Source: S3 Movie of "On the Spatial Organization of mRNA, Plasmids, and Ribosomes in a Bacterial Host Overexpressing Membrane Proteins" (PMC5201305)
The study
The authors use fluorescence imaging of single cells of the bacterium Lactococcus lactis, a protein production host, to ask where mRNAs encoding membrane proteins or cytoplasmic proteins are located when they are overexpressed from a plasmid.

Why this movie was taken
It is one of a set of live-cell movies, each of a different overexpressed mRNA, made because FISH on fixed cells gives only a static view. Here the mRNA encodes PS1Δ9, human presenilin 1 lacking exon 9, a foreign membrane protein known to be produced poorly in this host. The transcript carries 12 MS2 binding sites, which are bound by MS2 coat protein fused to GFP; both are made from nisin-inducible promoters. Fluorescence therefore reports MS2-GFP, bound to mRNA or free. Live cells lie on a thin agarose pad. Left panel: phase contrast (cells dark); right panel: GFP fluorescence (white), inferred from the images. The printed clock runs from 0 to 58 s over 30 frames, about 2 s apart. Scale bar 2 µm.

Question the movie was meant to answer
Where in living cells is the labelled PS1Δ9 mRNA, and how does it move, if at all, over about a minute?

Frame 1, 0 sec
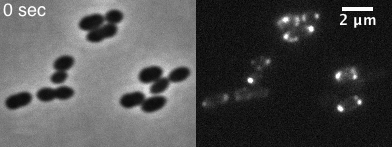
Lactococcus lactis is an ovoid bacterium that divides into pairs and short chains, and several cells here are still joined to their sisters. With no nucleus, ribosomes can engage an mRNA while it is still being transcribed. In many bacteria, the chromosome occupies mid-cell and leaves ribosome-rich space toward the poles, while in E. coli inner-membrane proteins are inserted during translation, which draws their mRNA to the membrane [PMC4874777]. Nisin drives production of both PS1Δ9 mRNA and the MS2-GFP that binds its 12 sites, so the movie asks whether this transcript has a preferred location and whether it stays there.

At the start, MS2-GFP is concentrated mainly in foci at or near the poles. Two cells of the five-cell group carry foci at both ends with a dim middle, and one cell in the upper group has a polar focus trailing into a curved band along its edge. The poles are not the only sites: the largest cell of the upper group has several patches in both halves, the brightest about a third of the way along. These foci probably hold several labelled transcripts each, though clustered MS2-GFP could look similar. Expression is very uneven: the other three cells of that five-cell group are nearly dark, and one joined pair shows only weak, spread-out signal, perhaps free MS2-GFP or small dispersed complexes. Plasmid copy number or induction may differ between cells. A single frame cannot show whether the foci are anchored or mobile.

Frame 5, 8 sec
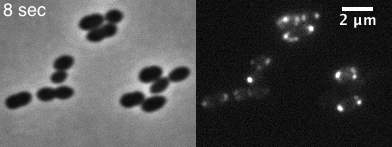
The brightest MS2-GFP foci hold their places for 8 s, so whatever carries the label is confined. The polar foci in the five-cell group, the bright focus in the small cell of the central pair, and the focus with its curved band in the upper group all keep their positions, shifting by only a few hundredths of a micrometre. In Bacillus subtilis, tagged mRNA is thought able to cross the whole cell in a few seconds [PMC9827431]. Probably many transcripts are held in large assemblies, perhaps with ribosomes and nascent PS1Δ9 at the membrane, or in crowded polar cytoplasm outside the nucleoid. Aggregated MS2-GFP would also sit still.

The weakly labelled joined pair behaves differently: its spread-out signal dims and becomes patchier, with faint spots now mainly in one cell. Bleaching could explain the dimming, but the patches shift more than image noise would make them, which suggests some small mobile complexes. Free MS2-GFP alone should even out within a second or so, so it is unlikely to be all that this pair contains.

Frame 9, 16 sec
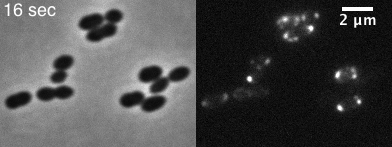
The PS1Δ9 mRNA label stays confined through 16 s, and the dim foci now show this as well as the bright ones. The lone cell beside the weak pair keeps a faint MS2-GFP focus near each pole, and the larger cell of the central pair keeps its few faint spots. Smaller amounts of label therefore also stay put, so large clump size is probably not the only reason for confinement. Attachment to the membrane during translation, or trapping in crowded cytoplasm around the nucleoid, would fit, though small MS2-GFP aggregates remain possible.

In the weak joined pair, the label keeps rearranging between frames, and its earlier faint spots have blurred into a haze across one cell. The lone cell's similarly faint foci do not do this, so noise alone is a less likely explanation. Probably this pair holds a mixture of free MS2-GFP and small mobile complexes, perhaps because it has few transcripts to bind.

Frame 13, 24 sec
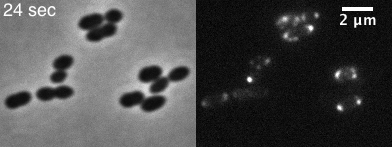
The PS1Δ9 mRNA label stays confined through 24 s, and it holds its position within a pole as well as between poles. In the upper labelled cell of the five-cell group, one pole carries two neighbouring MS2-GFP foci that neither merge nor trade places, and the opposite focus keeps its elongated shape. The curved band in the upper group likewise keeps its beaded path along the cell edge. Label free to wander through the polar cytoplasm should blur such patterns within seconds, so the complexes are probably tethered or tightly packed. The edge-following band fits ribosomes inserting nascent PS1Δ9 into the membrane, but a thin layer of cytoplasm squeezed around the nucleoid, or static MS2-GFP aggregates, could look the same.

Holding position does not mean holding content. In the lower labelled cell of that group, a faint companion beside one polar focus loses about a third of its remaining signal from 16 to 24 s, while the bright focus next to it loses only about 5%. Bleaching alone should dim neighbours alike, so some label has probably left this small site, come off its mRNA, or moved out of focus.

The weak joined pair still shows only a faint haze, which keeps shifting by more than noise should cause.

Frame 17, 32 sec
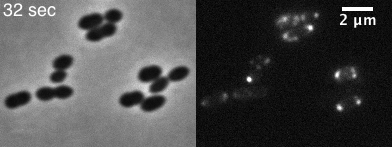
The PS1Δ9 mRNA label did not visibly relocate between 24 and 32 s, so its confinement now extends to about half a minute. The small displacement that does occur is a slow drift in one direction, shared by foci in separate cells and by the cell bodies themselves, so it reflects movement of the whole field rather than of the complexes.

The two poles also show no visible exchange of label. In the upper labelled cell of the five-cell group, the single strong MS2-GFP focus and the fainter pair opposite keep nearly the same relative brightness, and no focus appears or crosses mid-cell. A weak haze does fill the space between them, probably free MS2-GFP or a few dispersed complexes. If free coat protein is present, it could swap on and off binding sites without changing the foci, so a steady focus shows a stable site but not necessarily the same molecules. Stable tethering, nucleoid exclusion and MS2-GFP aggregation all remain possible.

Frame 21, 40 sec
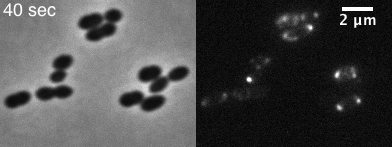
The PS1Δ9 mRNA label remains confined through 40 s, with no focus seen to cross mid-cell or leave its pole. In the upper labelled cell of the five-cell group, the single strong MS2-GFP focus still faces the weaker pair at the opposite pole.

What changes is brightness, in a steady fade that has been running since the start rather than beginning now. Labelled cells have lost roughly a fifth to two fifths of their signal by 40 s, while the layout is mostly preserved. If complexes were coming apart and releasing MS2-GFP, the haze in the same cells should brighten, and instead it has dimmed too. Photobleaching is therefore the likelier main cause. Messenger RNA decay could contribute, but mean half-lives in L. lactis are about 6 to 17 minutes depending on growth rate [PMC3596320], which would remove well under a tenth in 40 s even without new synthesis.

The weak joined pair again shows faint, changing patches, mostly in one cell, too faint to follow one by one. Stable position still cannot separate membrane tethering from nucleoid exclusion or MS2-GFP aggregation.

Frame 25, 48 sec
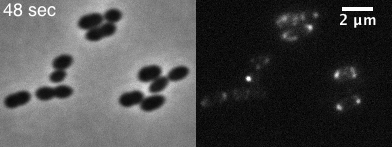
The PS1Δ9 mRNA label stayed where it was from 40 to 48 s, so confinement now covers most of the recording. Once the slow drift shared by all cells is set aside, the bright MS2-GFP foci have moved by no more than about 0.06 µm since the start. Over 48 s that implies a diffusion coefficient of about 2 × 10⁻⁵ µm²/s or less, whereas a mobile pool of MS2 protein thought to be mRNA-bound in B. subtilis moves at about 0.1 µm²/s [PMC8637298], thousands of times faster.

The central pair shows that the label can be held in different ways in joined cells. The larger cell keeps three faint spots near its outline, one at each end and one facing its sister, which fits several small complexes held at the membrane or around the nucleoid. They do not fade alike: the brightest, at the outer end, has lost about half its signal since the start, while the one facing the sister has lost less than a fifth. Bleaching alone should not do this, so label is probably leaving some sites or being replaced at others, although a slight focus change could contribute. The small cell has nearly all its label in one compact, very bright focus away from the junction. That focus is the stronger candidate for a large mRNA assembly or an MS2-GFP aggregate, but its stillness cannot distinguish them.

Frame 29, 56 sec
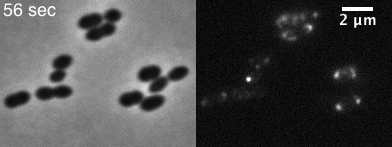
The PS1Δ9 mRNA label remains confined through 56 s: no MS2-GFP focus moves along its cell or changes poles. The curved band keeps its layout and most foci dim gradually without a visible rise in haze in the same cells, which again points to photobleaching more than release of label. The paired foci in the upper labelled cell of the five-cell group keep their places but not their contrast: the brighter one has lost about half its starting signal and its partner about a third, so the two are now nearly equal and the pole looks more like one continuous band. Some label has therefore probably redistributed within that pole, or left its brighter site.

The persistent layout may reflect cell history. In the constricted lower pair of the upper group, label lies mainly toward the outer ends and is sparse at the junction; the small cell of the central pair likewise keeps its focus away from its sister. Outer ends are usually the older poles, where protein aggregates accumulate in E. coli because the nucleoid excludes them [PMC3636022], but ribosome-rich space outside the nucleoid could give the same pattern. Over about a minute, the label shows stable, often polar confinement, not its molecular cause or proof of membrane attachment.

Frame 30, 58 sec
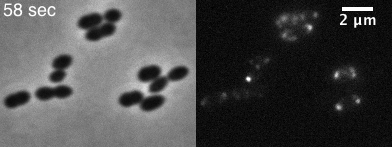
The PS1Δ9 mRNA label did not visibly relocate in the last 2 s, so the recording ends with the main MS2-GFP foci at the sites they held from the start. In the central pair, the larger cell's faint spots stay in place, but the one facing the sister now rivals the outer one that began about twice as bright. The small cell keeps its single compact focus. The weak joined pair still carries a faint, shifting haze.

My diffusion estimate at 48 s limits only net displacement: transcripts could still move quickly inside a focus too small to resolve, or be replaced there. The uneven fading of neighbouring spots makes some replacement or loss more likely.

The companion movies suggest that the tag alone does not cause this stillness. With the same 12 sites, bcaP and codY mRNA label is spread widely around or through the cells and rearranges within the minute, while SUT1 mRNA label sits in still foci like these. The transcript, or what its translation does, therefore probably matters. Stable location still does not show productive translation: PS1Δ9 transcripts may be held by ribosomes stalled at the membrane, crowded out of the nucleoid, or caught in aggregates. MS2-GFP without binding sites, and a PS1Δ9 mRNA that cannot be translated, would help separate these possibilities.

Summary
In *L. lactis*, PS1Δ9 mRNA is made and translated without a nuclear barrier, and MS2-GFP marks it by binding its 12 sites. At 0 s the label is already in foci mainly at or near the poles, in a curved band along one cell edge, in several patches along the largest cell of the upper group, and in faint spots near cell outlines. Bright and dim foci alike keep their places through 16, 32, 48 and 58 s, apart from a slow drift shared by the whole field. No focus visibly crosses mid-cell or changes poles. All labelled cells fade from the start, losing about 30 to 50% by 58 s, and the haze dims too, so photobleaching is likelier than general release of label. A few neighbouring spots fade unequally, which hints at local loss, exchange or redistribution. One weak joined pair carries a haze that rearranges more than noise would allow, probably small mobile complexes with some free MS2-GFP. Three of the five grouped cells stay nearly dark. The label is therefore largely confined, probably by ribosomes at the membrane, crowding outside the nucleoid, or aggregation.

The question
The movie answers this partly. In well-labelled cells, MS2-GFP lies mainly at or near the poles, with some along cell edges, and shows almost no net movement over 58 s. The 0, 16, 32, 48 and 58 s frames show this best in the two labelled cells of the five-cell group and in the small cell of the central pair. After allowing for about 0.1 µm of field drift, the bright foci are displaced by no more than about 0.06 µm, and the most shifted faint focus, in the lone cell, by about 0.1 µm. The companion movies show that this stillness is not general: bcaP and codY label rearranges within a minute, while SUT1 label sits in still foci as here. It need not be permanent either: in a companion movie lasting hours without added inducer, PS1Δ9 clusters disperse. The movie does not prove that every focus contains PS1Δ9 mRNA, because MS2-GFP may be unbound or aggregated. Nor can it show membrane attachment, productive translation, motion inside a focus, or how much exchange of molecules occurs.

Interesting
1. Sites hold still but do not fade alike. By the end, the central pair's outer spot has lost more than half its signal while the spot facing the sister has lost under a fifth, and a faint companion at one pole of the five-cell group's lower labelled cell halves within about 24 s. Exchange or local loss of label is my guess; a small focus change could contribute. Bleaching one focus and watching recovery, with focus held, would test this. The small central cell's focus looks constant, but it is saturated on display and its cell still loses about 30%.

2. Labelling differs sharply between neighbours, including cells touching in the five-cell group. The difference is clear, but its cause is a guess: plasmid copy number, nisin response, or PS1Δ9 toxicity. Combining plasmid labelling with a second nisin-driven reporter and FISH would separate these, and would show whether dark cells lack mRNA or only coat protein.

3. Some label favours outer ends over junctions with sisters, as in the small central cell. Old-pole inheritance of aggregates is possible, with low confidence because few cells show it and pole age is unknown. In *L. lactis*, nisin-making enzymes do prefer old poles [PMC7667030]. Tracking cells through divisions, with nucleoid and aggregate markers, would test this against nucleoid exclusion.

